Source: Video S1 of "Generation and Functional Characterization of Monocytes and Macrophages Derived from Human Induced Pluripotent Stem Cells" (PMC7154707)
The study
The authors describe a stepwise monolayer protocol for turning human induced pluripotent stem cells (hiPSCs) into monocytes and then macrophages. hiPSCs are seeded as small colonies on Matrigel, then treated for mesoderm induction (days 0 to 2), hemogenic endothelium induction (days 2 to 5) and hematopoietic induction (days 5 to 9).

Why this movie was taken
It follows the culture in the second half of the hematopoietic induction step, in medium containing VEGF, FGF2, SCF, IL-3, IL-6 and TPO, which is refreshed on day 7. It is a single greyscale transmitted-light view with no fluorescent marker, so nothing in the image identifies cell type by colour. The hiPSC line filmed is not stated. Frames were taken every 30 min from differentiation day 7 to day 9 and play at 10 frames per second; the file contains repeated frames. No clock is printed. Scale bar 200 µm.

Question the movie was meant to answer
How, if at all, do the shape, arrangement and number of cells in the culture change between day 7 and day 9, and where in the field?

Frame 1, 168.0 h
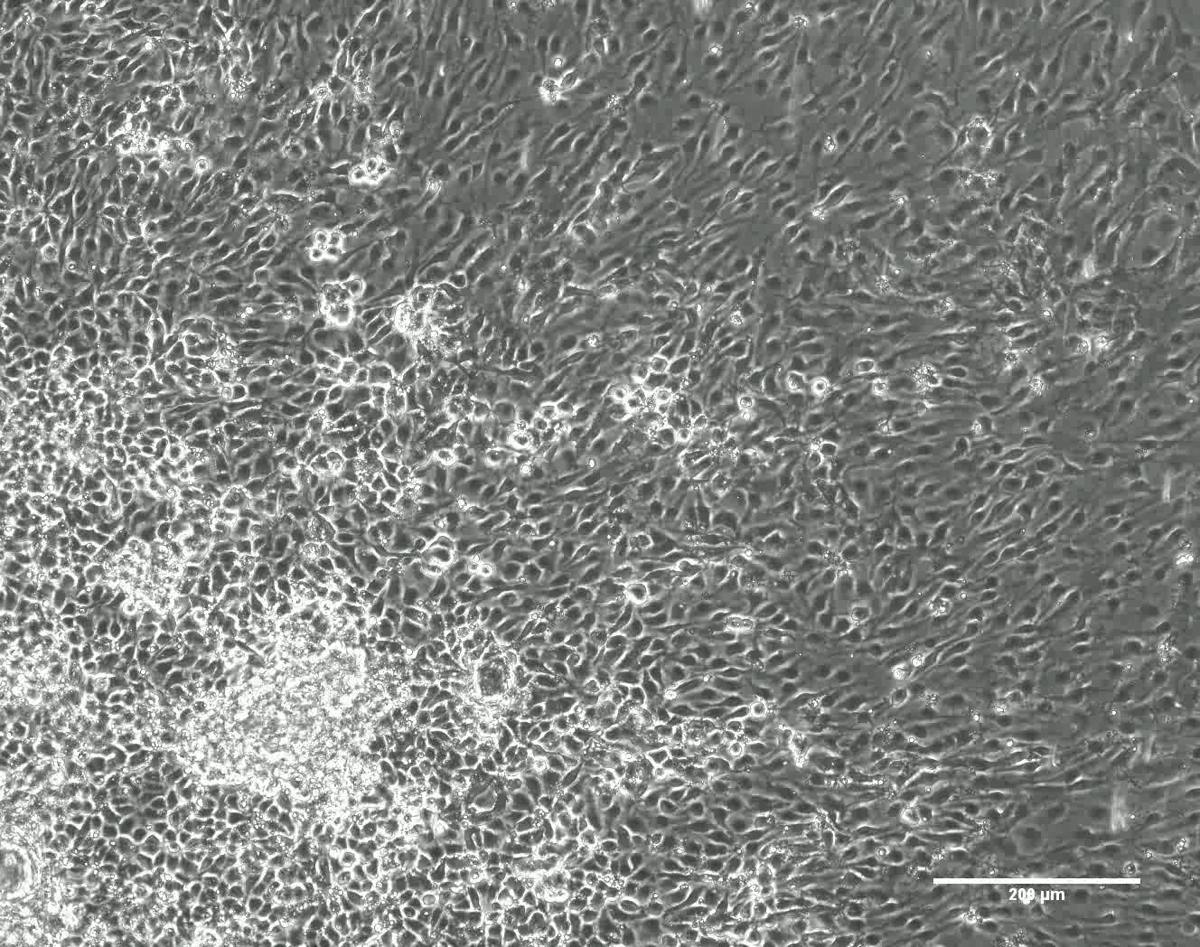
This culture is a human iPSC-derived sheet that has been steered through mesoderm toward hemogenic endothelium, the specialised endothelium that makes blood. In other work, such cells undergo endothelial-to-hematopoietic transition: RUNX1 activity shuts down the endothelial programme, the flat cell loosens its junctions, rounds up and leaves the layer as a progenitor. Here VEGF and FGF2 should support the endothelial and mesodermal cells, while SCF, IL-3, IL-6 and TPO should favour survival and division of newly formed blood cells. The movie asks whether, and where, adherent cells give rise to round ones over the next two days.

At day 7 the culture is still overwhelmingly an adherent layer, graded in density. A piled-up, multilayered mass, probably the core of an original colony, is surrounded by tightly packed polygonal cells, which give way outward to elongated, locally aligned spindle cells with more space between them; these could be endothelial or mesenchymal. Small clusters of round, phase-bright cells already sit mainly in the intermediate zone between core and periphery. They may be the first emerging hematopoietic cells, but mitotic or dying cells also round up and look bright, and a single frame without markers cannot separate them.

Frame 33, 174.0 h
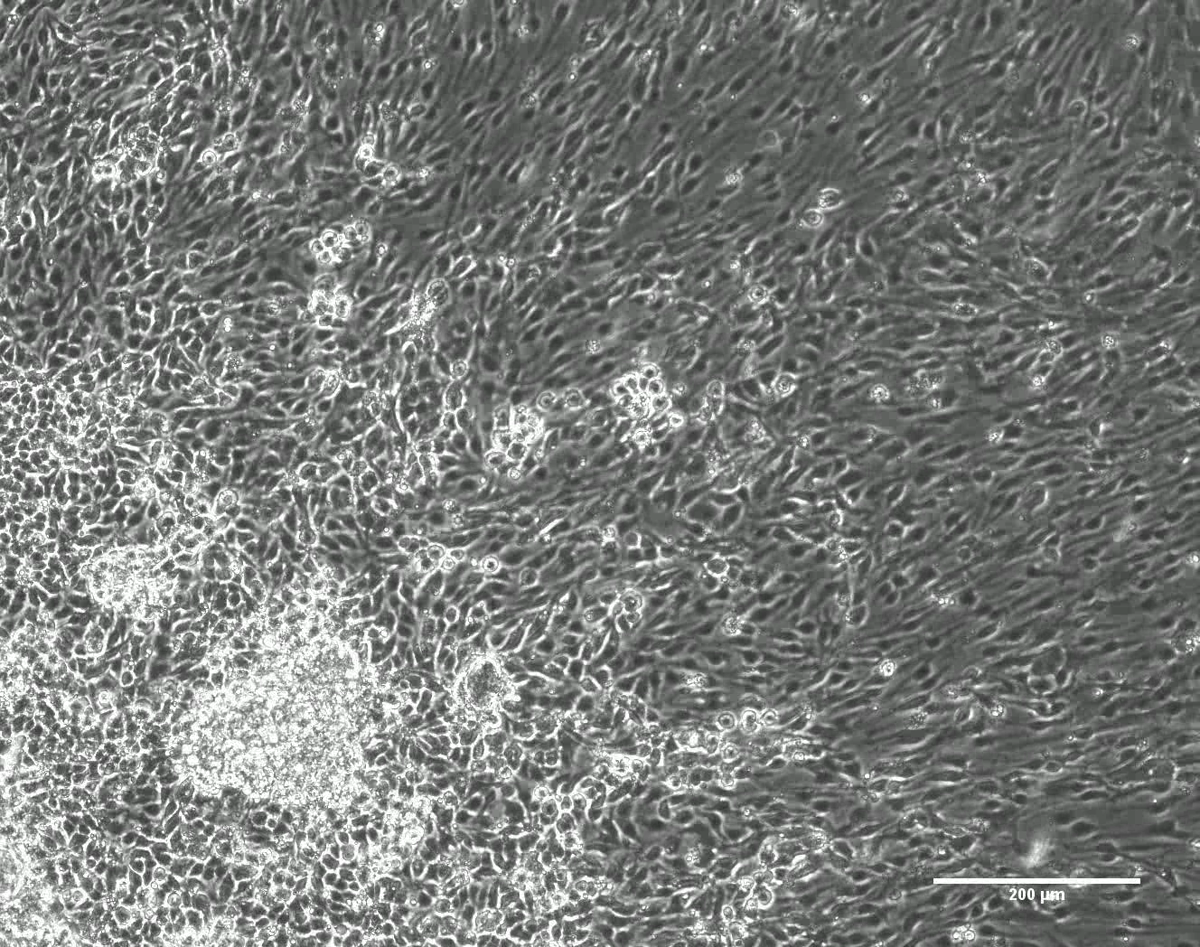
The round cells are behaving like a lasting population rather than passing through a brief state. The clusters between core and periphery stay in nearly the same places for six hours. Mitosis in cultured human cells usually lasts about an hour (52 min median in one line, PMC3180452), and dying cells tend to shrink and fragment, so this persistence weakens both explanations for the clusters. It fits early hematopoietic cells still held by the layer, probably through residual adhesion to neighbours or to the cells beneath.

Single round cells can move on their own. Just beyond the core, two round cells touch at the start and then draw apart to about 40 µm by 174 h, both staying round. Sister cells separating after a division would look like this, but nothing before the first frame can show it.

Two clusters beyond the core tighten from loose groups into compact, grape-like ones, one mostly within the first hour or two. That speed suggests gathering or further rounding of cells already there more than proliferation, though later divisions could add cells. No wave of release is visible. The core mass gains a sharper edge, probably by compaction, although focus may contribute.

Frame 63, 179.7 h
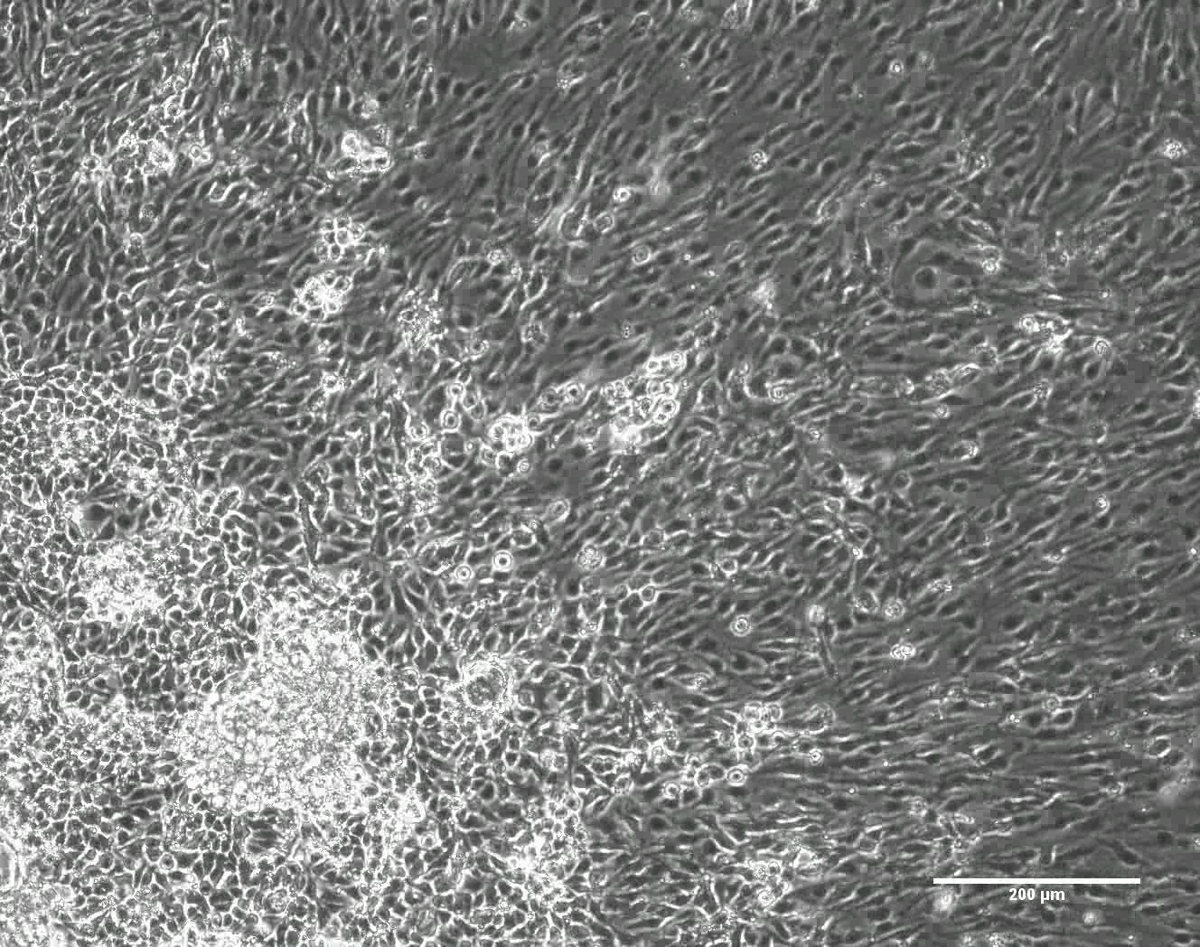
The round-cell groups are still rearranging in place, and the hematopoietic programme has not yet produced a broad rise in round cells. The outer of the two clusters beyond the core changes by about 177 h from a grape-like ball to a group drawn out along the neighbouring spindle cells. Its partner becomes smaller and denser, so compaction is not a one-way trend. The round cells probably remain loosely attached and are carried or guided by the moving layer beneath, although their own crawling could contribute.

Just beyond the core, the two round cells that had drawn apart both persist, about 40 µm from each other. One stays bright throughout; the other is dimmer at first, tucked against an adherent neighbour, and brightens by 177 h. Such persistence argues against simple mitotic arrest and fits tethered progenitors, but quiescent or dying cells remain possible.

The core mass holds its position and overall size, while cells along its outer flank look more tightly packed and cobblestone-like, consistent with continuing growth or crowding.

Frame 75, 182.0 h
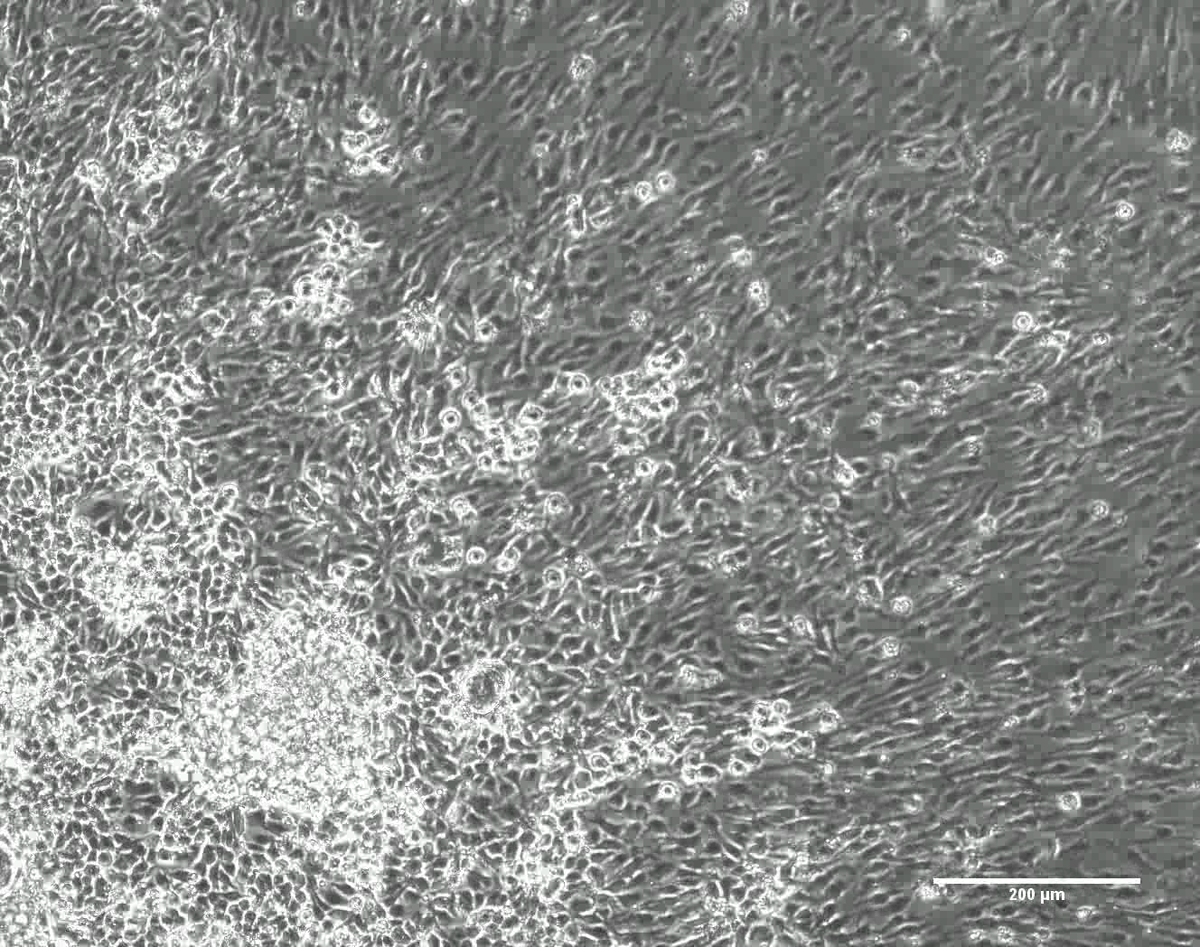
Round cells are becoming more distinct, and probably more numerous, at several sites around the core, consistent with more cells rounding up from the layer or with existing ones dividing. The clearest case is on the core's outer flank, where a few round cells among the cobblestone and spindle cells become a string of separate, bright-rimmed spheres, already evident by 181.2 h, before the hazier final view. The string lies roughly along the neighbouring spindle cells, suggesting local emergence or guidance by the layer.

The inner of the two clusters beyond the core loosens after about 181 h into a spread group of individual cells, reversing its earlier tightening, and its partner also opens out. Weaker cohesion would fit maturing progenitors, but the clusters stay in place, so this is loosening rather than visible release.

The persistent pair near the core remains, again arguing against mitotic arrest. The core and the adjacent ring of cells hold their positions; whether the ring is a fold, a dome or a rosette is unclear.

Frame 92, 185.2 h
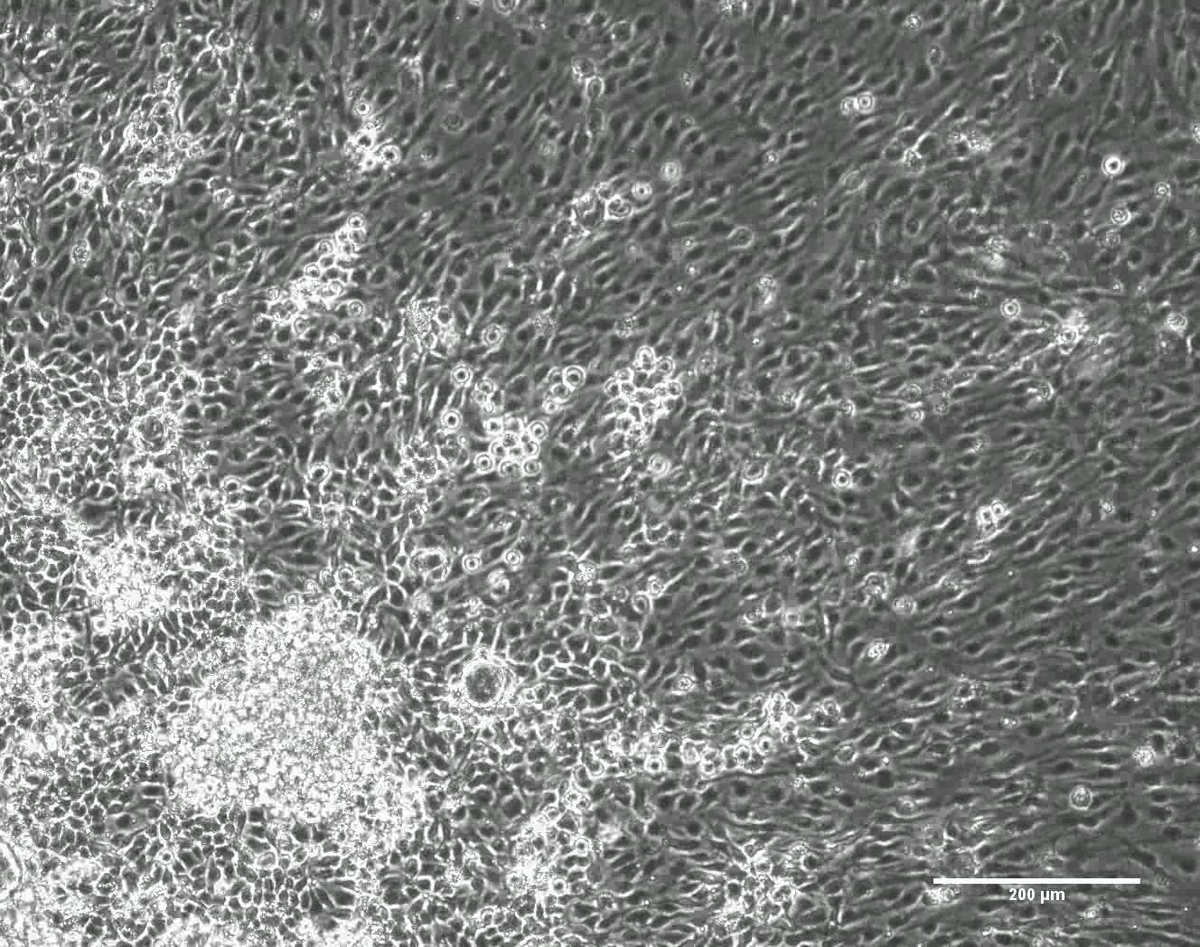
The hematopoietic-like cells are still gathering and respacing on the layer, without visible mass release. The inner cluster beyond the core is again a compact group of distinct spheres, so its earlier loosening was reversible and is weak evidence of maturation. Its partner draws out into a cobbled patch, and the string on the core's outer flank closes into a more continuous chain. Beyond these, a sparse group fills out into a small cluster by about 184 h, which fits local rounding up or recruitment more than repeated division in so short a time.

Some round cells in the sparse outer layer seem to come from above it. A blurred body appears over the spindle cells by about 183.3 h and comes into focus there as a lone sphere around 184 h, so the cell was already round and raised before it settled. It is still alone at 185.0 h and is a touching pair at 185.2 h. Division of a round cell is the likeliest reading, though arrival of a second cell is possible; its lineage is unknown.

The core separates more clearly from the dense material on its inner side, with elongated cells spanning the gap, probably through compaction under tension. The adjacent ring is now a crisp circle around a darker centre, favouring a dome or rosette over a fold, though focus may contribute.

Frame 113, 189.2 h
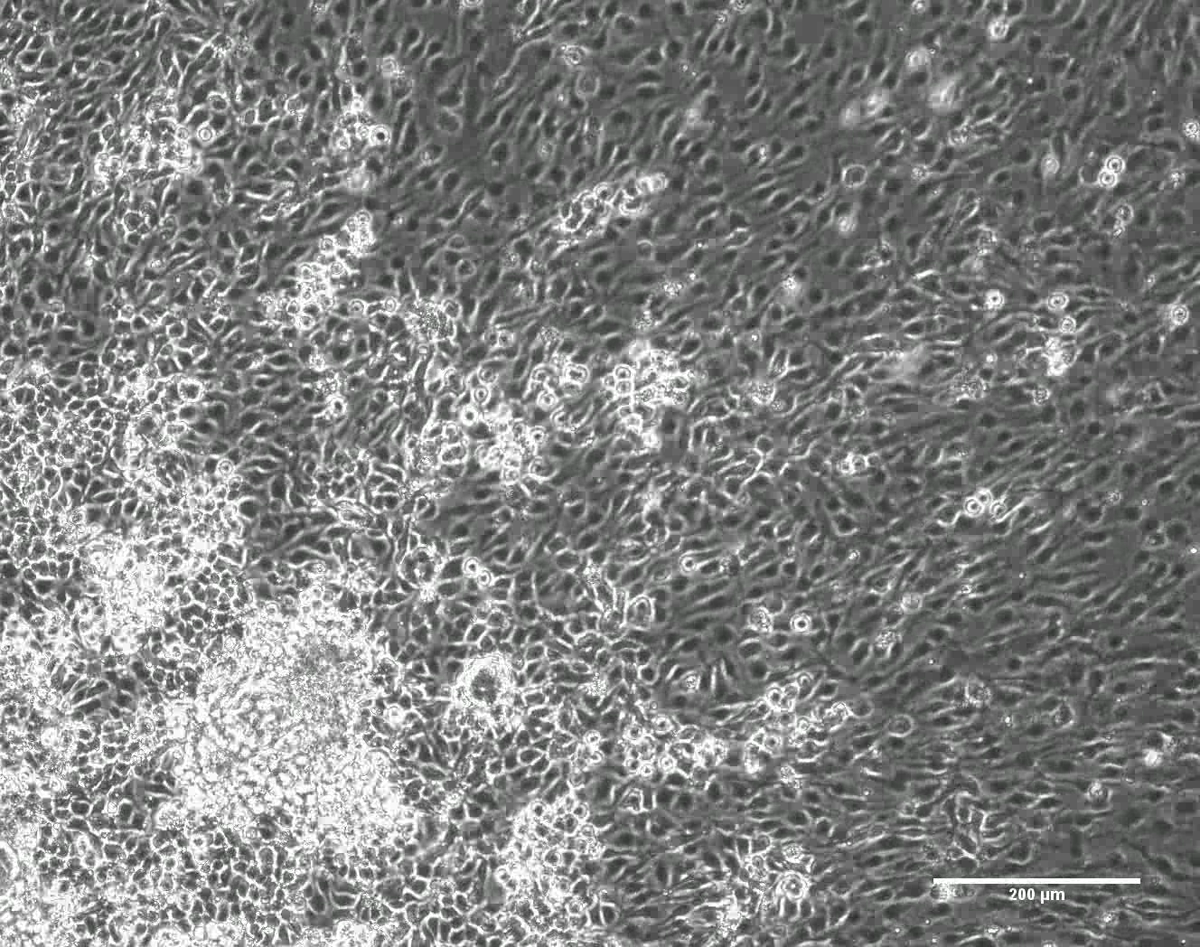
Round cells in the sparse outer zone are dividing or pairing while they sit above the layer, which fits progenitors that stay round through the cell cycle. The touching pair formed near 185 h blurs from about 186.3 h while the spindle cells stay sharp, then comes back into focus around 189 h as two separate spheres in the same place. Dividing adherent cells usually re-spread sooner. A second, brighter sphere farther out stays single from about 184 h to 187.7 h, blurs at 188 h with another body beside it, and is a touching pair by 189 h. Division is likely in both cases, but a second cell drifting in cannot be ruled out.

More blurred round bodies appear here from 187.8 h, so loosely held cells above the sheet are becoming commoner; dying cells would look similar.

Most groups remain held in place. The chain on the core's outer flank broadens into a cobbled patch, and an outlying row compacts along the spindle-cell axis. Near the core, one of the two persistent cells stays put. A third sphere appears beside it by about 188.4 h and makes contact, while the other long-lived cell is gone by 189.2 h, so a new arrival or newly rounded cell, not the old partner, forms the touching pair.

The core keeps its outline. The ring's dark centre narrows and its rim becomes ragged, consistent with a dome or rosette contracting, though focus may contribute.

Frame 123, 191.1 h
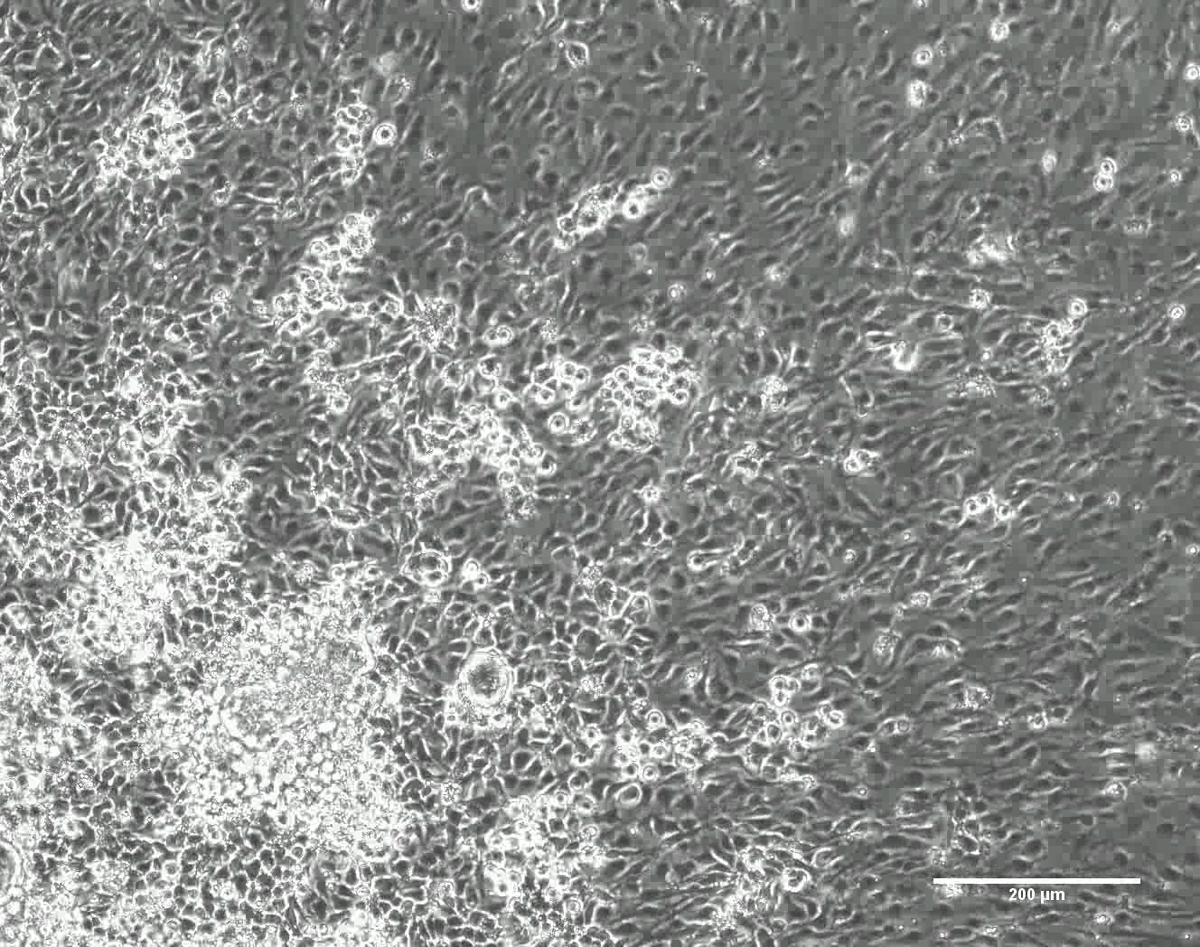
The round, hematopoietic-like cells are lifting clear of the sheet while mostly staying tethered to it. In the sparse outer zone, the blurred bodies seen earlier keep roughly the same neighbourhood to 190.7 h. At 191.1 h the focus is evidently higher: at least two sharp spheres appear there while the spindle cells blur. This supports the idea that these cells sit above the layer. Their limited drift suggests weak attachment rather than free floating, though they could be settled or dying cells. The touching pair formed near 189 h stays together and round throughout.

Between the core and periphery, the paired clusters resolve into more separate spheres, with round cells also filling the space between them by 190.5 h, before the focal shift. Probably, junctions with the layer are loosening and more cells are rounding up, with some division possible. The final crispness exaggerates any gain in number.

The core stays in place, and its interior is becoming structured: curved, nested outlines are visible within it by 189.5 h and again at 190.3 h, suggesting folds or cavities in the mass, though focus could be revealing existing structure. The ring's rim is smooth again, so its earlier raggedness was not sustained contraction; a raised dome or hollow rosette remains likely.

